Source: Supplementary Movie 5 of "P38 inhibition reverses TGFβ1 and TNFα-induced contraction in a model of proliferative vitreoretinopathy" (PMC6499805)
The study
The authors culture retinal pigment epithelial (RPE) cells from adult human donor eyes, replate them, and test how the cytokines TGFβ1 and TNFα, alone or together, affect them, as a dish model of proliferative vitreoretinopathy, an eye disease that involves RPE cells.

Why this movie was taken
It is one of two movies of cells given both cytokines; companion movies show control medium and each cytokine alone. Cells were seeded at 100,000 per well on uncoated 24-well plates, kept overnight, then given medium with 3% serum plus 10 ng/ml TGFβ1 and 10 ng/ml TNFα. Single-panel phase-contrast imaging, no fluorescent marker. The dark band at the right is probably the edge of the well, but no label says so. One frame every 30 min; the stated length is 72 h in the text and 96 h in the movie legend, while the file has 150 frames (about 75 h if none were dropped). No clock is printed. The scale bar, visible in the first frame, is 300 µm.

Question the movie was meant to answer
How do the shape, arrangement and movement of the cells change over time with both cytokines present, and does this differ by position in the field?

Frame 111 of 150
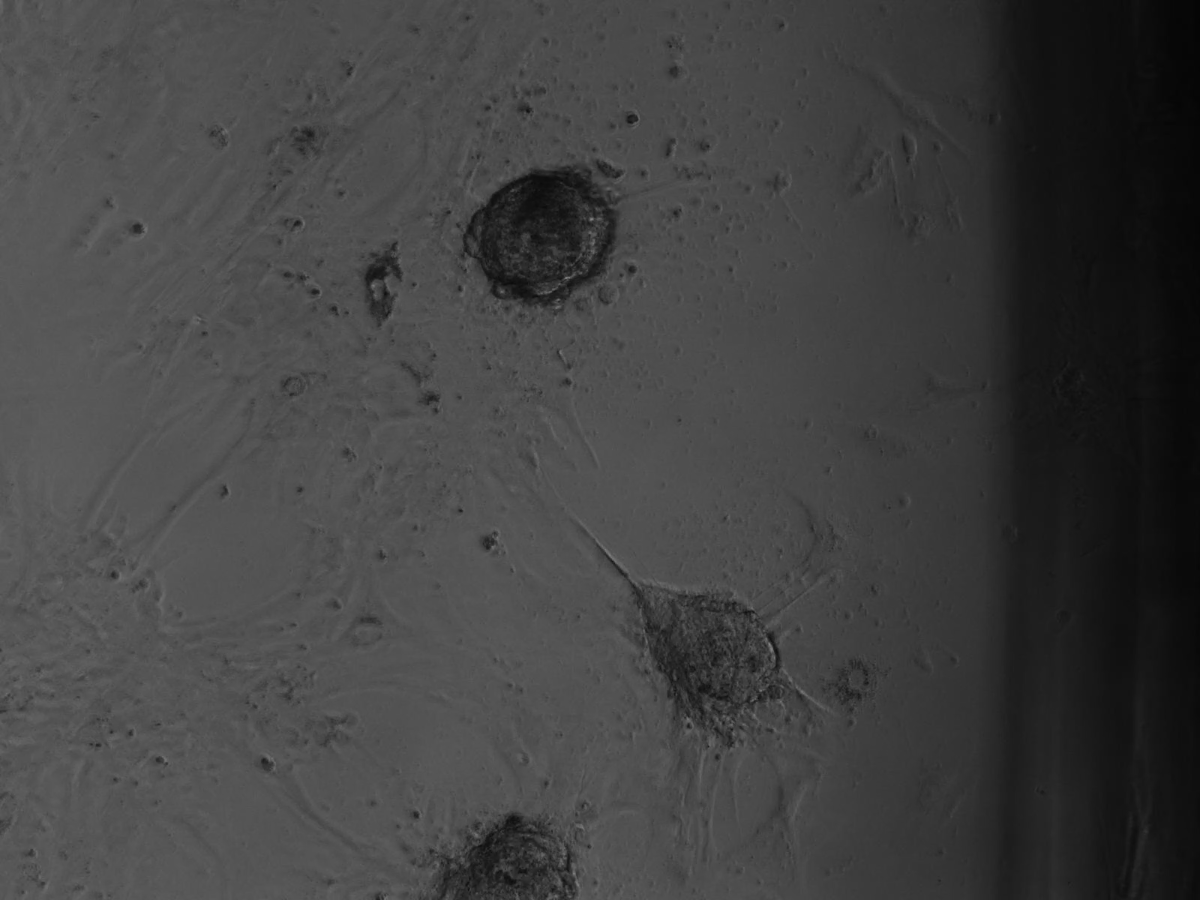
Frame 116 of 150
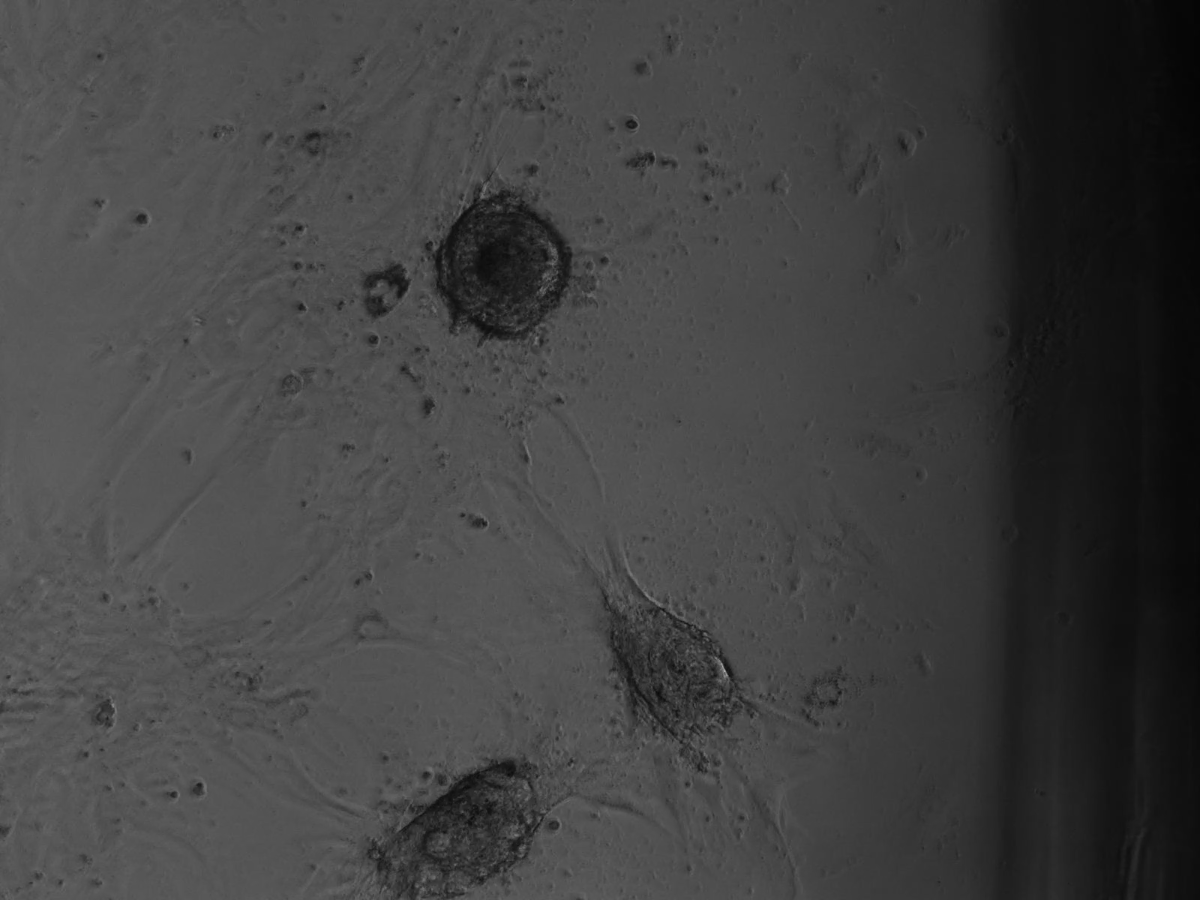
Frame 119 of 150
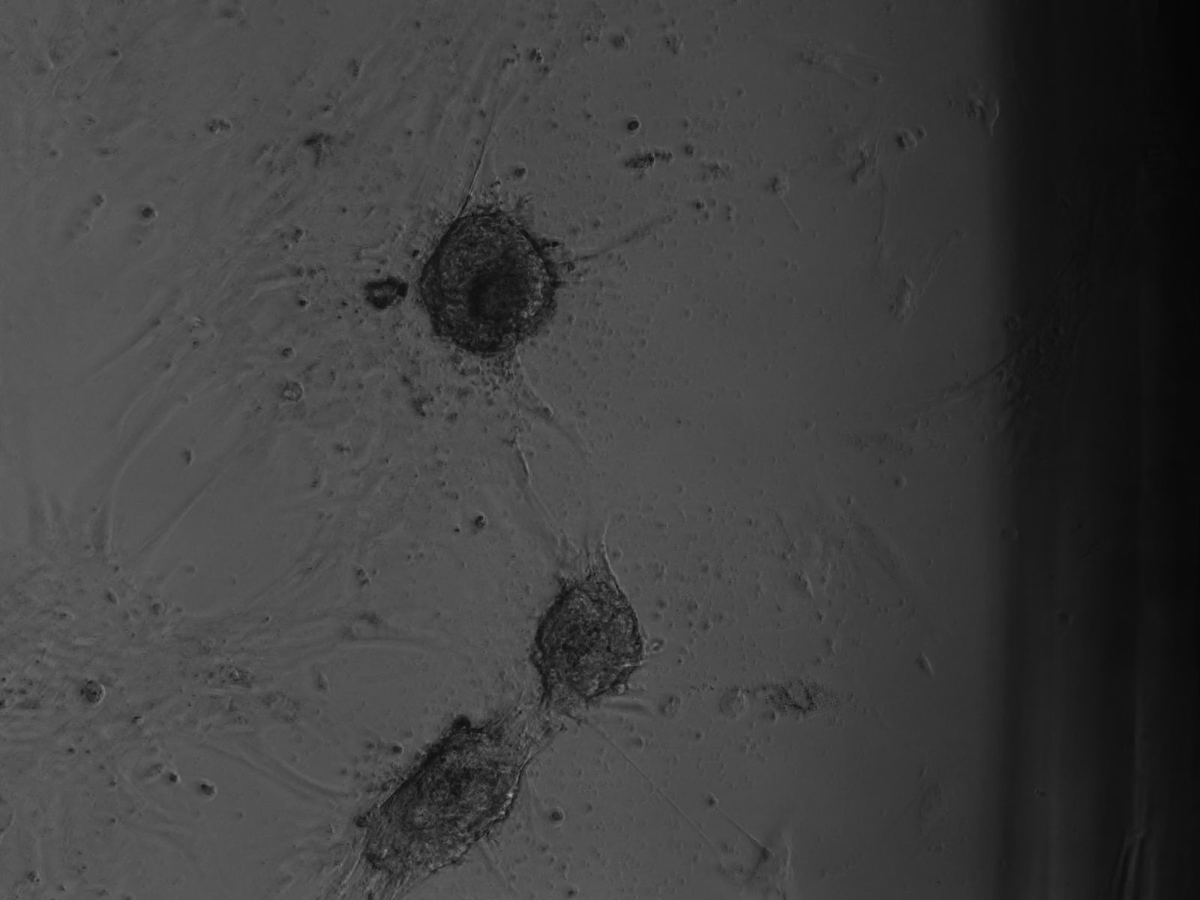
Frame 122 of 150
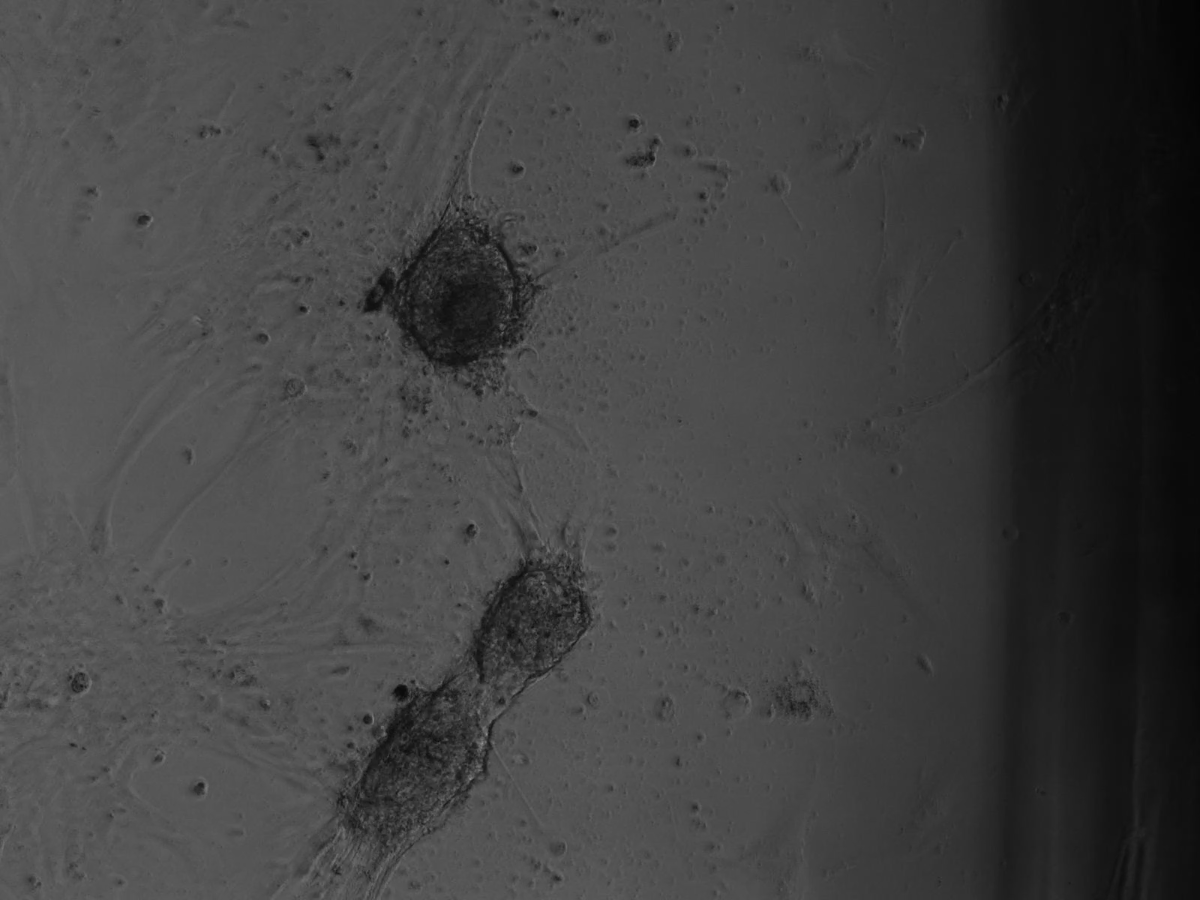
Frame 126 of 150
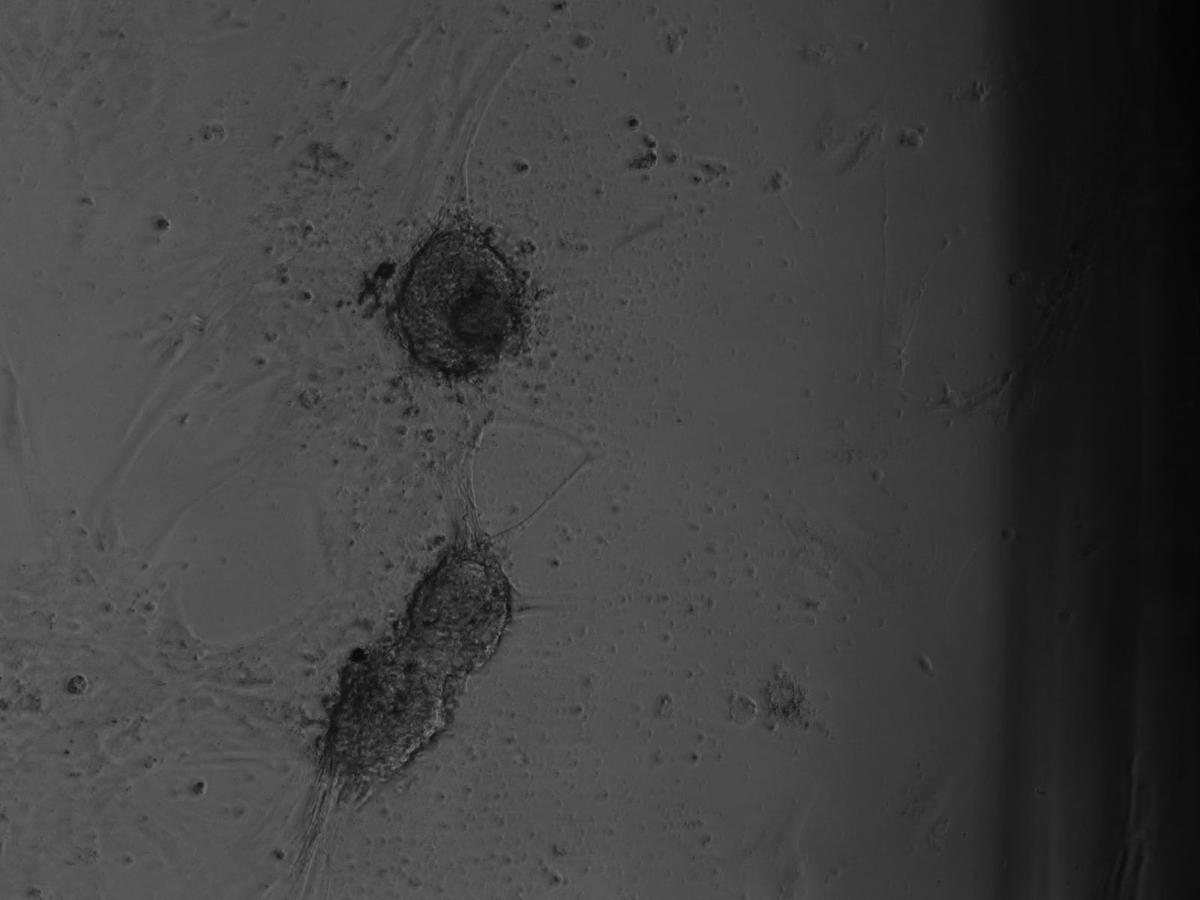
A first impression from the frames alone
Aggregates travel by stick-slip, with jumps paired to visible loss of single anchors. Seen: quiet half hours are broken by large steps when a thread disappears or thins (116-119, 120, 126-128, 130-131, 133-135, 138-139). Steps of the whole mass remain frequent late, then give way to slow creep after the upper thread is gone (141-149). Inference: stored tension is released in discrete failures, so adhesion lifetime, not migration speed, sets the rate. Against a simple version, at 70 h the mass advanced as much before the release as after, so steady shortening of the remaining links also contributes.

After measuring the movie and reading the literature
Clumps lurch in spurts; tether link unproven
Contracting clumps of human eye pigment cells do move in uneven lurches, as the source paper already says of this very movie, but only 6 of 12 large lurches coincided with the clear loss of an anchoring thread, so it is not shown that snapping threads set the pace.

The claim that single thread losses pace the travel did not pass its test: only 6 of 12 large jumps had a discrete loss, and 4 of 10 losses had no jump. Minute-scale imaging, tether cutting and force measurement, which would settle cause, cannot be run on these files.

When human RPE cells receive TGFβ1 and TNFα near the well wall, the layer peels, rounds into three masses, and these are drawn together and off to the left. The uneven travel is real. The substrate is still to within about 1.6 px per frame after 116, while the right-hand aggregate makes half-hour steps of 14 to over 200 µm, median 45 µm; 12 of 25 carry 75% of its path. Jumps are nearly half of all steps and fast steps cluster, so this is not a clean stick then slip.

Some steps do coincide with a thread vanishing: 116-117 (79 µm), 118-120 (50 and 48 µm), 127-128 (88 µm), 131-132 and 138-139. Over all 26 intervals, the median was 48 µm with discrete loss and 36 µm without (p = 0.21), and the means did not favour loss (p = 0.64). Adding bundle thinning pairs 8 of 12 jumps (p = 0.07-0.11; circular shift 0.15-0.19). Threads went with little movement at 115-116, 122-123 and 128-129. The two largest jumps, 133-135, came as the masses merged and swung left while upper threads persisted. Scoring was by eye and not blind; the sample is small, so a moderate link is not excluded.

Direction does not help: 9 of 9 steps pointed away from the lost anchor, but so did 9 of 9 preceding steps. Threads trail behind a pulled mass, and some lengthen before going. At the last release the upper clump moved as far before (58 px) as after (55 px). I infer that pulling, merging and release act together; their order is untested.

In 2 of 2 other double-cytokine movies threads vanish as edges recoil, but 0 of 2 show a travelling mass with repeated jumps. Sampled frames of the control and single-cytokine movies show no aggregates.

The source paper already says of this movie that membranes contract in 'discrete, almost rhythmic spurts, eventually ripping cells off the plate', and shows blebbistatin and W-7 blocking mass formation (Fig. 2). I found no rhythm. Anchor pacing is not in the parts I read, and is not demonstrated here. It is the only paper I opened; searches were mostly off target, and Figs 3-5 and 7 stayed unopened when calls ran out.

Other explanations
1) Adhesion lifetime alone sets the rate (first reader): for, pairs such as 116-117 and 127-128; against, 6 of 12 jumps lack a discrete loss, 4 of 10 losses lack a jump, p 0.07-0.21 (medians) and 0.64 (means, strict), and the earlier steps had the same direction. About 12%.
2) Pulling pulses or coalescence cause the jumps and thread loss is only a consequence: for, 125-126, 134-136 and 139-140 move without a discrete loss; against, quiet steps follow some losses (127-128 then 16 µm; 131-132 then 16 µm; 140-141 then 8 µm or less), though 118-119 and 138-139 are followed by 48 and 61 µm. About 20%.
3) Stage shift, medium flow or dropped frames: against, static substrate after 116 and clumps stepping in different directions in one interval (131-132: upper (-30,7), right (-4,-28) px). Dropped frames cannot be fully excluded, as no clock is printed. About 3%.

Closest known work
Nearest, and the only paper opened: PMC6499805 (source). Same movie; reports discrete, almost rhythmic contraction spurts, cells ripped off the plate and motile masses. Left as new: step sizes, and a count of jumps against single thread losses, which did not establish a link.
Not opened (search abstracts only): PMC5515442, TNFα + TGFβ2 aggregates in ARPE-19; PMC11285874, migration versus convection in adherent cell aggregates; PMC8514103, monolayer to aggregate by adhesion and tension; PMC3069105, single-cell adhesion and force model. None of these abstracts mentions aggregate jumps paired with lost tethers. Stick-slip by adhesion rupture and recoil is long known for single cells (established knowledge, not checked here). Seven searches were mostly off target, so absence in print is weak.

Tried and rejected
Threshold segmentation: boundaries merge and the left edge truncates the mass; check only. Upper-clump template slipped from about 131-134 (scores 0.38-0.69) and was not used for 133-136; the 131-132 upper step (score 0.38) enters the direction list and is the weakest of the 9. Right and third templates clip at the left edge after 141. Rhythm: no support, positive lag-1 correlation. Direction as proof of release: rejected, since the preceding step has the same direction. Movie 4 tracking began at frame 120, so its main contraction was judged by eye and by frame difference. The tracks of the right and third aggregates are not independent after they join (about 121). Blind rescoring of thread loss was needed and not done; no calls remain.

